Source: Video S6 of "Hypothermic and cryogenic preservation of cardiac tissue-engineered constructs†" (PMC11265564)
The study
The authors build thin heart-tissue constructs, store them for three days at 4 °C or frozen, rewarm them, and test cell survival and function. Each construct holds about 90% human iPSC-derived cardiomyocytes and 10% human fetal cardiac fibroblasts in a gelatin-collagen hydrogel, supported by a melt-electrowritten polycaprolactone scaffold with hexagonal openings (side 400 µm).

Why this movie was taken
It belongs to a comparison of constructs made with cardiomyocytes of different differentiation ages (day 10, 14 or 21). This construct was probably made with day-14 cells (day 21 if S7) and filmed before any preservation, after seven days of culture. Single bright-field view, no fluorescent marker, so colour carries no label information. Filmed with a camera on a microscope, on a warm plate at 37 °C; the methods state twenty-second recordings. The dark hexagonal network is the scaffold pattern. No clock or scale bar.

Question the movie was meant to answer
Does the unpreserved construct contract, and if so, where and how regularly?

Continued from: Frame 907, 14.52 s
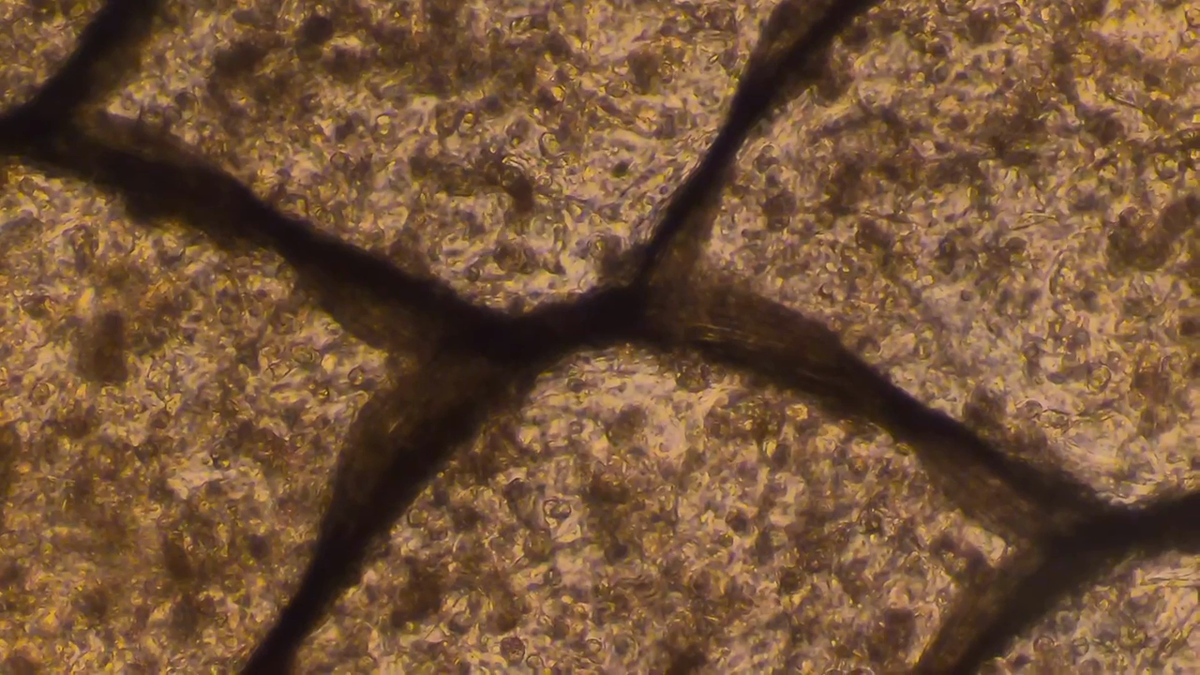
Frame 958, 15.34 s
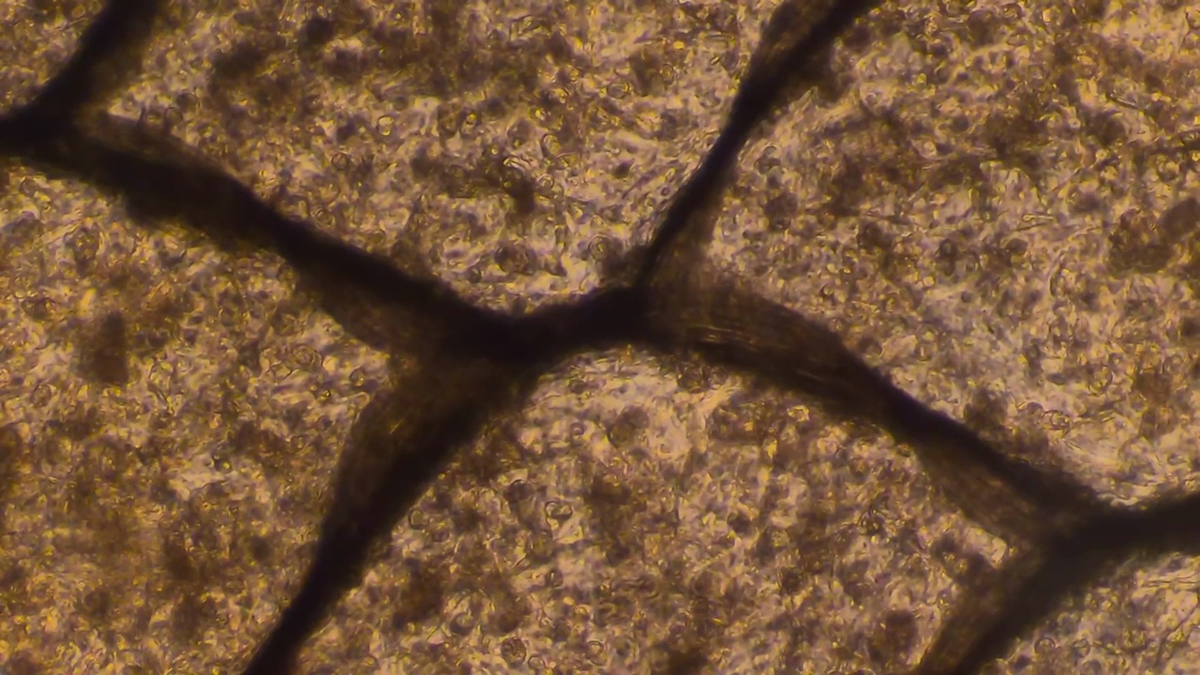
The tissue beats on schedule while the disturbance dies away. The whole construct swings back toward the lower right by 14.57 s and still quivers until about 14.7 s, as a knocked dish would. Within that, the cells begin to shift against the fibres at about 14.55 s, peak near 14.76 s and are relaxed by about 15.0 s, 0.8 s after the previous beat and with the usual size.

The cells' displacement relative to the struts identifies this as a contraction, because a jolt moves cells and fibres equally. The normal timing also shows that the knock neither triggered an early beat nor delayed one, although stretch can depolarise cardiomyocytes in other preparations; this stretch was probably too small.

The construct then rests for about a third of a second with cells and struts back in place. At 15.34 s cells in several compartments are just starting to move again, the onset of the next beat.

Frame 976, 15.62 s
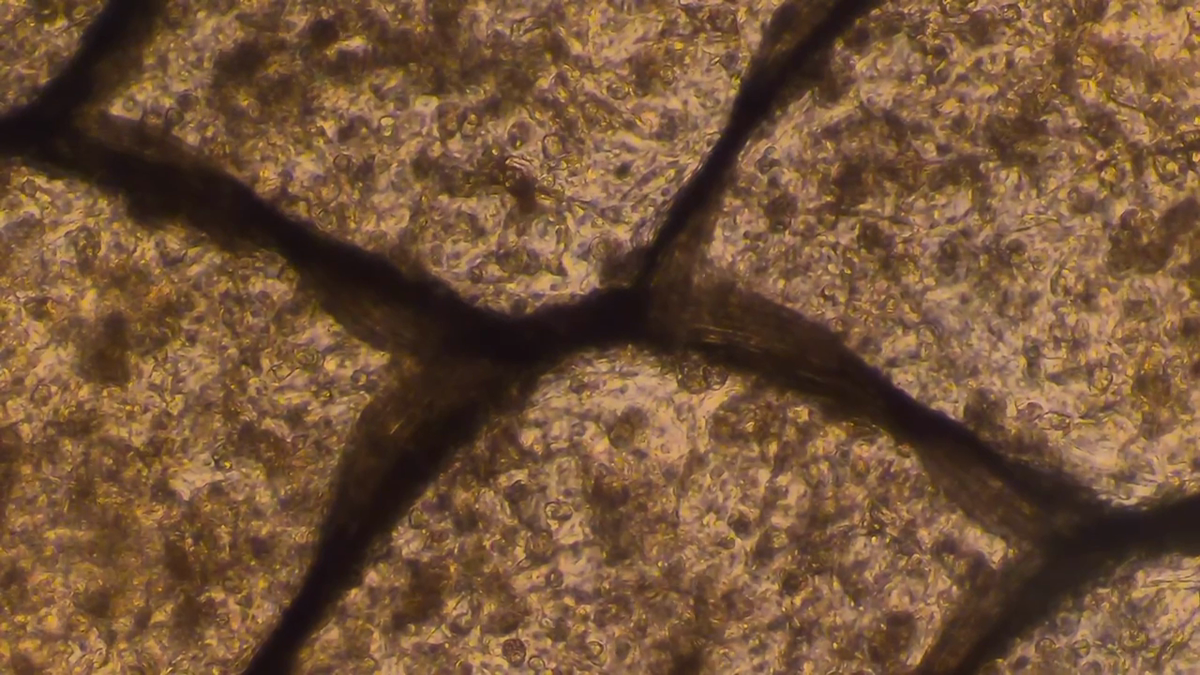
The cardiomyocytes contract again, this time seen almost from its start. From 15.34 s the cells shift against the fibres in all four compartments, reach their peak near 15.54 s and have begun to relax by 15.62 s. Elongated cells beside the upper strut and the dark clump across the fibre are displaced toward the central struts, and the rounded cells under the lower strut are drawn away from it.

The struts move too, by about a micrometre toward the lower compartment, but less uniformly than in the shift at 14.52 s: the field draws slightly inward, so the flexible frame is deformed a little by the pull. In similar hexagonal melt-electrowritten tissues with nine cardiomyocytes to one fibroblast, contraction also visibly deforms the scaffold (PMC13577836).

This peak follows the one at 14.76 s by 0.8 s, the same interval as before the disturbance. The cells' crisper look at the peak probably comes partly from their slowing at the turning point and partly from tissue shifting through the focal plane.

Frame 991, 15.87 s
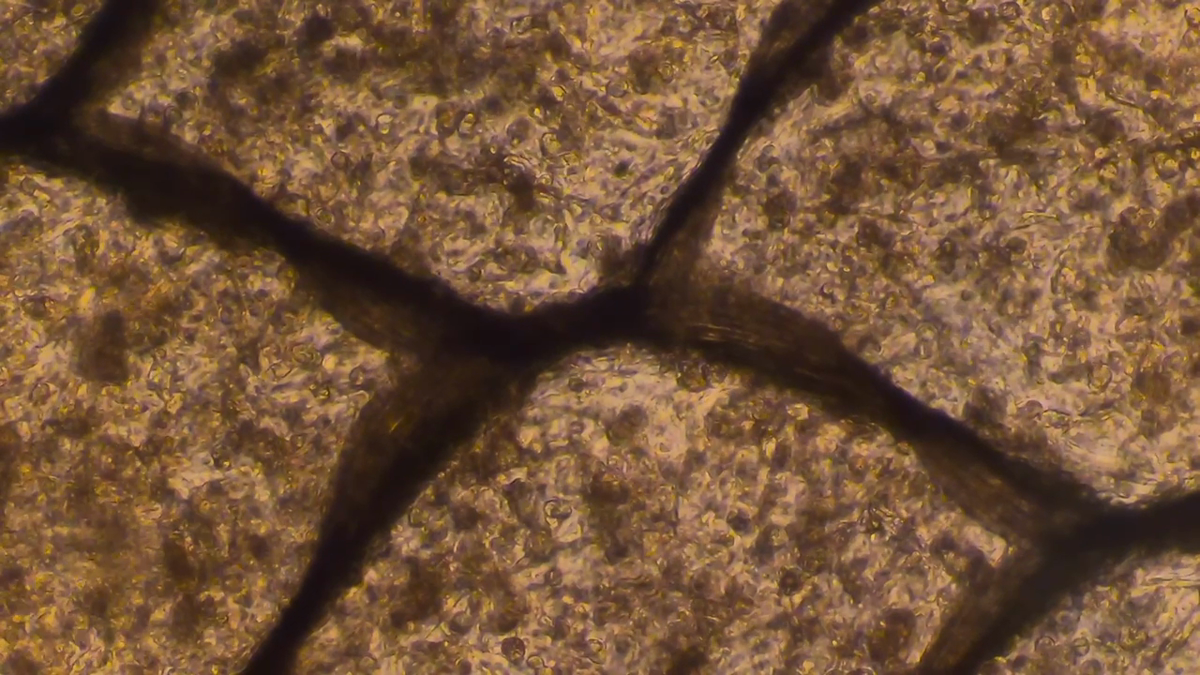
The tissue relaxes completely from the beat that peaked near 15.54 s. Cells in all four compartments lose half of their displacement by about 15.67 s and are back in place by about 15.82 s, including the elongated cells along the upper strut and the rounded ones under the lower strut.

The scaffold lags behind in settling. Struts and webs swing past their resting place, reach about 1.5 µm toward the upper compartments near 15.77 s, and at 15.87 s are still drifting back. This overshoot has followed every beat, so it belongs to the mechanics of the construct: probably elastic rebound once the cardiomyocytes let go, though contraction of tissue outside the view could add to it.

Full relaxation within about 0.3 s of the peak is brisk for immature cells and leaves about a third of a second of rest at this rate. The same recovery on both sides of the fibres suggests that the compartments share one cycle.

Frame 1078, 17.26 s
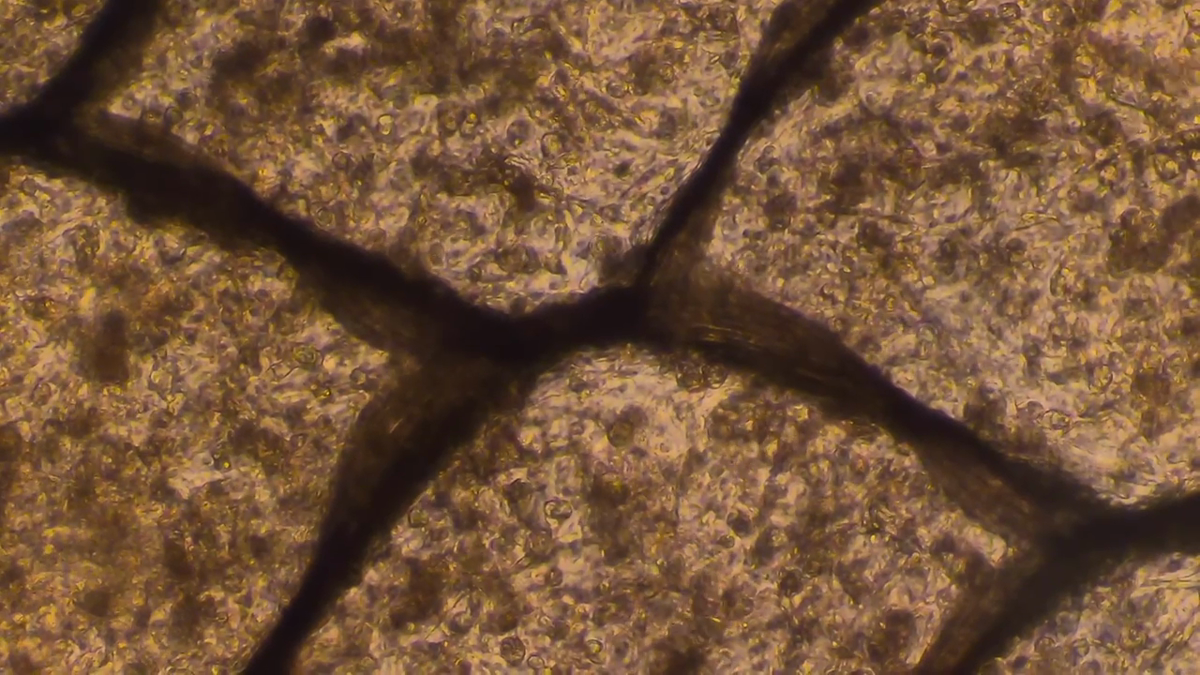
The tissue beats twice more, with peaks near 16.32 and 17.13 s, and 17.26 s catches the second beat about halfway through relaxation. The interval is again 0.8 s, and both beats match the earlier ones in size, with cells in all four compartments displaced against the fibres and then returned. Between them the cells rest from about 16.6 to 16.9 s, in the same places as after previous beats.

At 17.26 s the cells are still partly displaced while the struts have already swung through their resting place. That difference in timing shows that cells and frame are not simply moving as one body, as they would in a knock: the cells are working against an elastic support.

The unchanged interval more than two seconds after the disturbance at 14.52 s means the pacemaking cells were not lastingly affected.

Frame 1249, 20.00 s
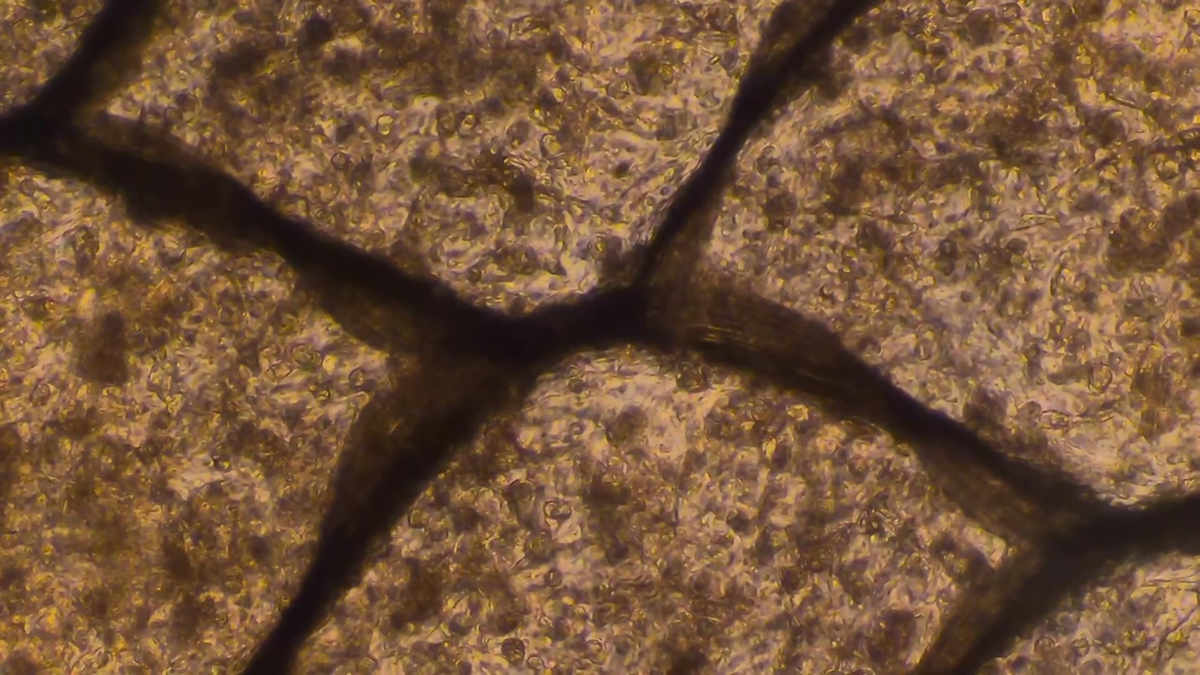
The tissue beats three more times, with peaks near 17.9, 18.7 and 19.5 s, and ends the recording relaxed. In the last beat the cells start to shift at about 19.3 s and are back by about 19.75 s, and at 20.00 s cells, webs and struts lie essentially where they were at the start.

That makes 25 beats in 20 s, one every 0.79 to 0.80 s, or about 75 per minute, with intervals varying by only one or two hundredths of a second and no missed beat. The upper, lower, left and right compartments moved in every one. So regular, shared a rhythm suggests that one pacemaking group drives electrically coupled tissue across the struts, though only voltage or calcium imaging could show the path of the impulse.

The pull on each cell's surroundings is small, about a micrometre, and the frame deforms only slightly, so bright field establishes that the tissue beats but not how much force it makes. The whole-field jump at 14.52 s was a separate, rigid disturbance.

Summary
The tissue beats throughout the recording: 25 beats in 20 s, one about every 0.8 s (75 beats per minute), with intervals that vary by only one or two hundredths of a second. Each beat lasts about 0.45 s, with roughly 0.2 s of shortening and 0.2 s of relaxation, probably following a calcium transient, and about a third of a second of rest follows. Cells in the upper, lower, left and right compartments all move in every beat, typically 0.5 to 0.8 µm relative to the fibres and up to about 2 µm, if the hexagon sides are 400 µm. The struts move as well: they are carried a micrometre or so toward the lower compartment, rebound past their resting place as the cells relax, and settle. The whole-field jump at 14.52 s is rigid, faster than a beat and occurs while the cells are at rest, so it was probably a knock; the next beat came on time. Cells, struts and webs end where they began, so attachment held.

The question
The movie answers clearly that this unpreserved construct contracts, and very regularly. It contracts in all four main compartments in view, with starts that agree to within about 0.05 s. Passive pulling alone does not explain this well, because patches inside each compartment draw together by up to a few per cent while the frame around them changes by well under one per cent. Which compartment leads, and whether any region is only dragged, cannot be resolved here. Force, voltage and calcium are not measured. In the companion movie that is probably of day-10 cells, the construct also beats, but about half as fast and less evenly (about 1.5 s between beats); the one probably of day-21 cells shows much fainter movement. These are single constructs, so the difference need not come from cell age.

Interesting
First, contraction is patchy: areas where cells draw together lie beside areas that are stretched, in every compartment. Cells near the struts move nearly as much as those farther away, so stiff fibres alone do not explain it; unevenly distributed or differently oriented cardiomyocytes probably do. I am fairly sure of the unevenness, not the cause, and some apparent stretch could be tissue shifting through the focal plane. Displacement mapping followed by troponin staining of the same field would test it.

Second, the beat interval hardly varies and the compartments keep time, which could mean that one dominant pacemaker region drives well-coupled tissue. I am confident of the regularity but only moderately of the cause; optical voltage mapping, then partial gap-junction block, would show whether one wave crosses the struts.

Third, the scaffold is not a rigid frame. The junctions at either side of the field approach each other by about 0.1% in each beat, and the network overshoots during relaxation. The deformation is small but repeats; the overshoot could be elastic rebound or the pull of tissue out of view. In similar hexagonal scaffolds contraction also deforms the frame (PMC13577836). Filming the whole construct, with and without a myosin inhibitor, would separate these, and laser-cutting a streaked web would show whether it carries the force.

